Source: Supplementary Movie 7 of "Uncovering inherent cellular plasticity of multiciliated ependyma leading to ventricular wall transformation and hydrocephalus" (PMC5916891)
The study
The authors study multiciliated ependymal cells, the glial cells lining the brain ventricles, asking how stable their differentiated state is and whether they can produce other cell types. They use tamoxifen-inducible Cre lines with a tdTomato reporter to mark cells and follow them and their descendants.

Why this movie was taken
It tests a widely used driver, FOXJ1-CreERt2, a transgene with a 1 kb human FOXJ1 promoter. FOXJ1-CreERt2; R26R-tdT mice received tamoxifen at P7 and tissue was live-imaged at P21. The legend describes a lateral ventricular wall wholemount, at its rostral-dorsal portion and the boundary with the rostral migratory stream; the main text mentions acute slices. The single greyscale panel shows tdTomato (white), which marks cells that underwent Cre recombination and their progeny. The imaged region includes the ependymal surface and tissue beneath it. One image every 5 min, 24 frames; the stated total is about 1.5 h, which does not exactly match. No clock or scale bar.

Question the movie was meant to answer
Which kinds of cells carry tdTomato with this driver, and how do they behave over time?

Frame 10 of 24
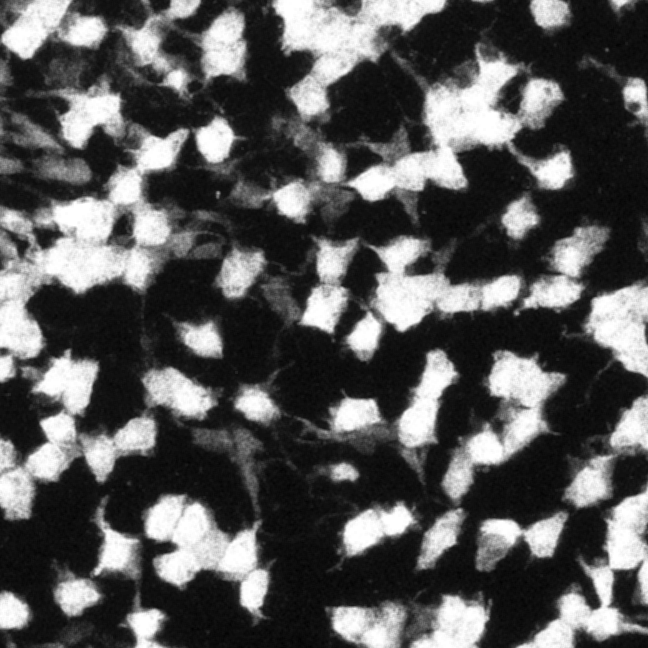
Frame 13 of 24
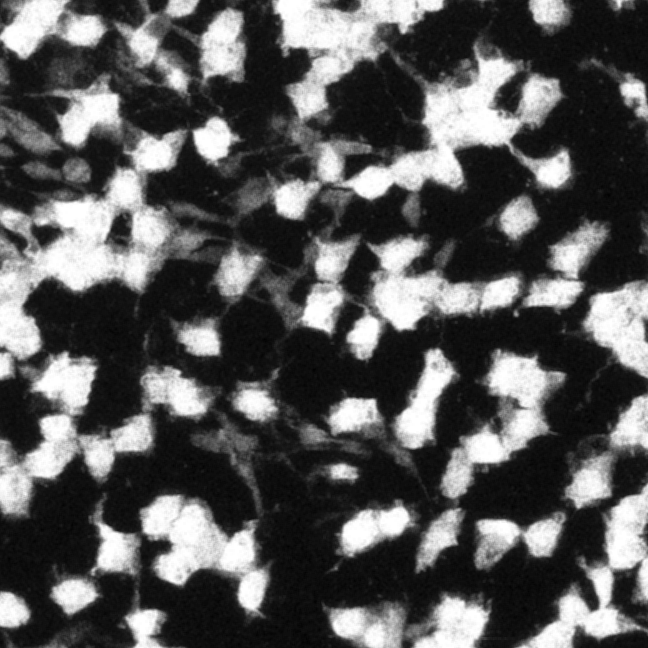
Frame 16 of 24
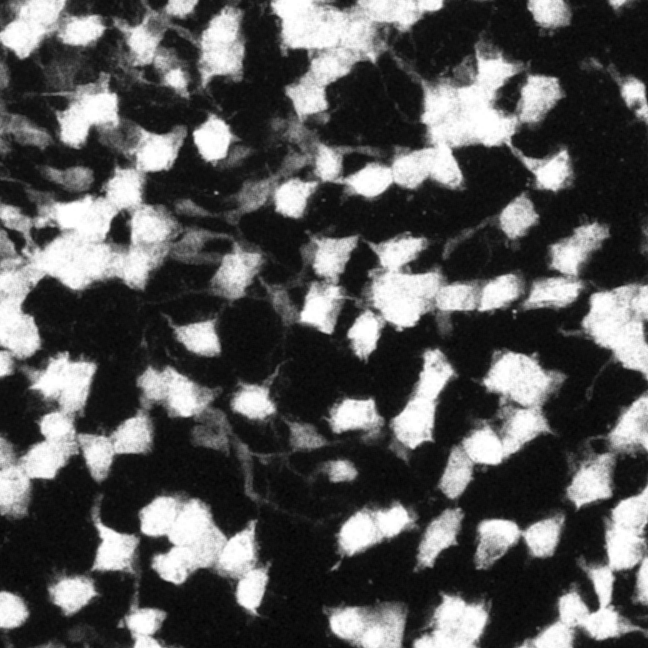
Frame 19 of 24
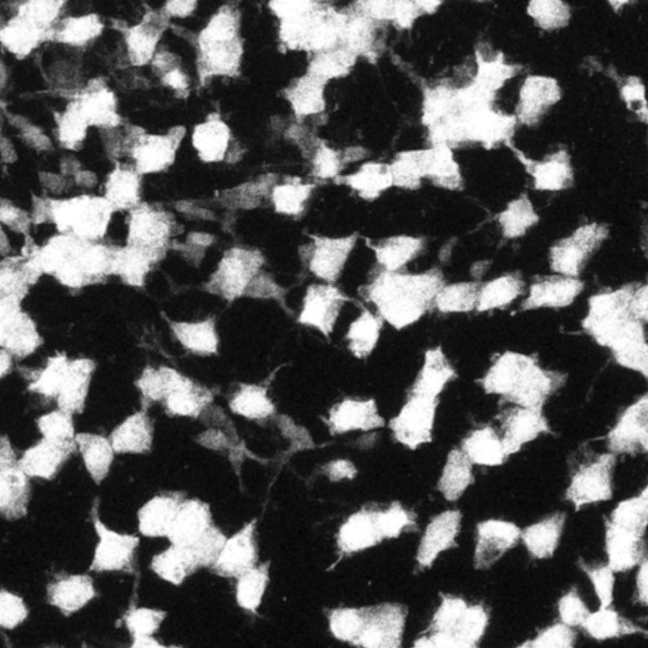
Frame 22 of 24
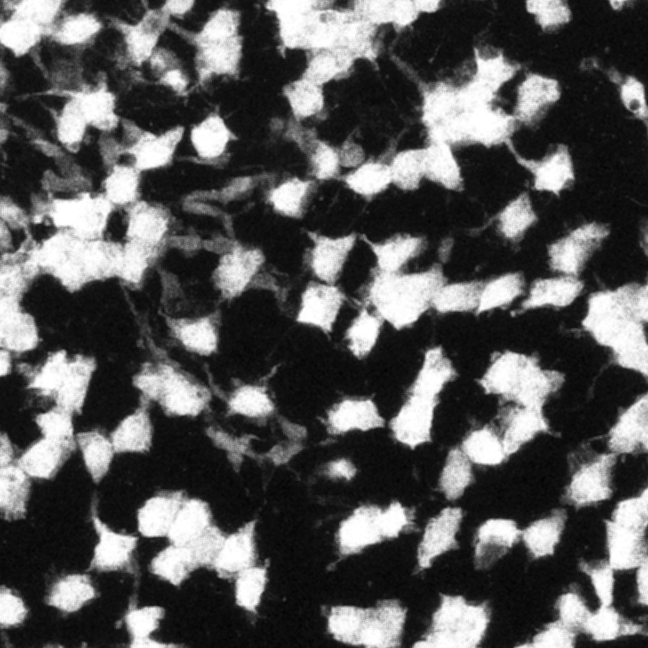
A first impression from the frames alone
A faint labelled cell in the chain rounds up and is replaced by two smaller round bodies. Frames show a smoothly round profile from about frame 12 to 18. At frame 19 two smaller rounded bodies lie side by side in its place, and by frame 20 they have spread into an angular mass. Long rounding, a pair of small bodies and then flattening fit mitosis. If so, labelled cells outside the ependymal sheet were still amplifying 14 days after tamoxifen. That matters for reading this driver, because one recombined progenitor could then give many labelled neuroblasts. Furrow and chromatin are not visible, so overlapping cells sliding apart remain possible.

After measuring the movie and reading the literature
One labelled cell beneath the ependyma probably divides
In one movie of brain-wall tissue from a mouse line meant to label only ependymal cells, one faintly labelled cell beside a migrating chain becomes a ball for about half an hour and is then replaced by two smaller bodies, which most likely means that it divides.

What could not be tested comes first. There is no z-stack, chromatin marker or staining, so division cannot be proved. The one substitute, conservation of fluorescence, did not discriminate: the site brightens by 6%, but in equal boxes the change lies within the range of 14 ordinary cell entries elsewhere.

What is seen is one event in one movie. Beneath bright, stationary ependymal cells, fainter cells migrate. At the edge of one chain, a faint cell emerges from an elongated body, becomes a smooth ball in about frame 12 and stays so until frame 18, roughly half an hour. In frame 19 the ball is gone. Two smaller rounded bodies joined at a neck take its place, one in space that had been dark for four frames. They then flatten against their neighbours. The movie is stable there. The first reader's description holds with one correction: an elongated neighbour touches the ball from the start, so frame 19 contains three bodies.

Mitosis explains this best. Rounding is long, the change is abrupt, and the two bodies are similar in size, 20 and 21 px against about 30 px for the ball. By eye, none of 14 other places where a dark spot suddenly filled shows this sequence. The authors' annotated division in Movie 3 does. Against it, summed sphere volumes fall short (0.67-0.78), frame 19 outlines depend on hand-placed centres, cells here slide within one frame, and one roundish cell simply re-elongates. I put mitosis at about 72%, overlap and sliding at 17%, and entry from another plane at 8%.

The wider interpretation is untested. One probable division at P21 fits a transit-amplifying progenitor or a dividing neuroblast. It does not show descent from one recombined stem cell or any degree of amplification. The culture medium for this movie is not stated, and one of the two media contains EGF and FGF, so relevance in vivo is uncertain.

The paper does not mention this division. It uses the movie for migrating neuroblasts and already concludes that this promoter labels postnatal stem cells; Supplementary Fig. 11 shows labelled progeny without proliferation data. Division of neuroblasts in the migratory stream and of transit-amplifying cells is established, and ectopic activity of this promoter is stated elsewhere. What remains new is a single probable instance of known biology, of modest interest.

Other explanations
1) Two cells overlapped in depth and slid apart, about 17%. For: cells here move into dark space within 5 min (18 of 19,666 dark boxes filled in one step, 1 of them the focal event); one apparent split at x 290-330, y 430, frames 17-20 looks like a neighbour sliding in; total signal would also be roughly unchanged in an additive projection. Against: R is one smooth disc for about 7 frames with no seam, and both A and B are smaller than R.

2) An out-of-plane cell entered at A while R shrank, about 8%. For: the signal change at the site is inside the range of ordinary entries, so conservation cannot exclude it. Against: R itself shrinks to a smaller rounded B in the same step.

3) Rounding without division. Rounding alone is not diagnostic: a larger roundish cell near x 250, y 192 (frames 11-12) re-elongates without splitting. It does not by itself explain two bodies.

4) Apoptotic fragmentation, about 2%. Against: no blebs, both bodies spread afterwards.

5) Drift, gain or splicing artefact, below 1%.

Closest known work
Nearest opened: PMC8583928, a review stating that postnatal neuroblasts divide while migrating through the RMS (citing Menezes 1995, Luskin 1993). Same: division in the postnatal stream. Different: no FOXJ1 driver. Left as new: only that one cell labelled by the human FOXJ1-CreERt2 transgene probably does this in this movie.

PMC4779908 (opened): live-imaging review; transit-amplifying cells divide several times before neuroblasts, mostly in vitro.

PMC2780296 (opened): two-photon slice movies; stem and progenitor cells non-motile. It cites Coskun et al. 2007, whose title says SVZ neuronal progenitors 'undergo multiple divisions and retract their processes prior to each cytokinesis'; only that title was seen, and the search did not return the paper.

PMC5789075 (opened): human FOXJ1 promoter lines express far more outside the ependymal layer than the knock-in. Same driver problem; no live division in the passages read.

PMC5916891 (source, opened): labelled migrating neuroblasts with this driver, no division noted.

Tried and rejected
Signal conservation as proof of division: dropped, because equal boxes at 14 ordinary entry events overlap the focal change; the positive control itself varies (Movie 3 total 533k to 597k across its division). Circle fitting failed on several frames. Watershed mis-split A and B, so nearest-centre division and a neck profile were used. An all-frame search for round bodies gave 2,887 unspecific hits, so no mitotic rate is given; two hit regions were a re-elongating cell and a sliding pair. Movies 2, 4, 5 and 6 not opened: different driver or culture, hourly frames.

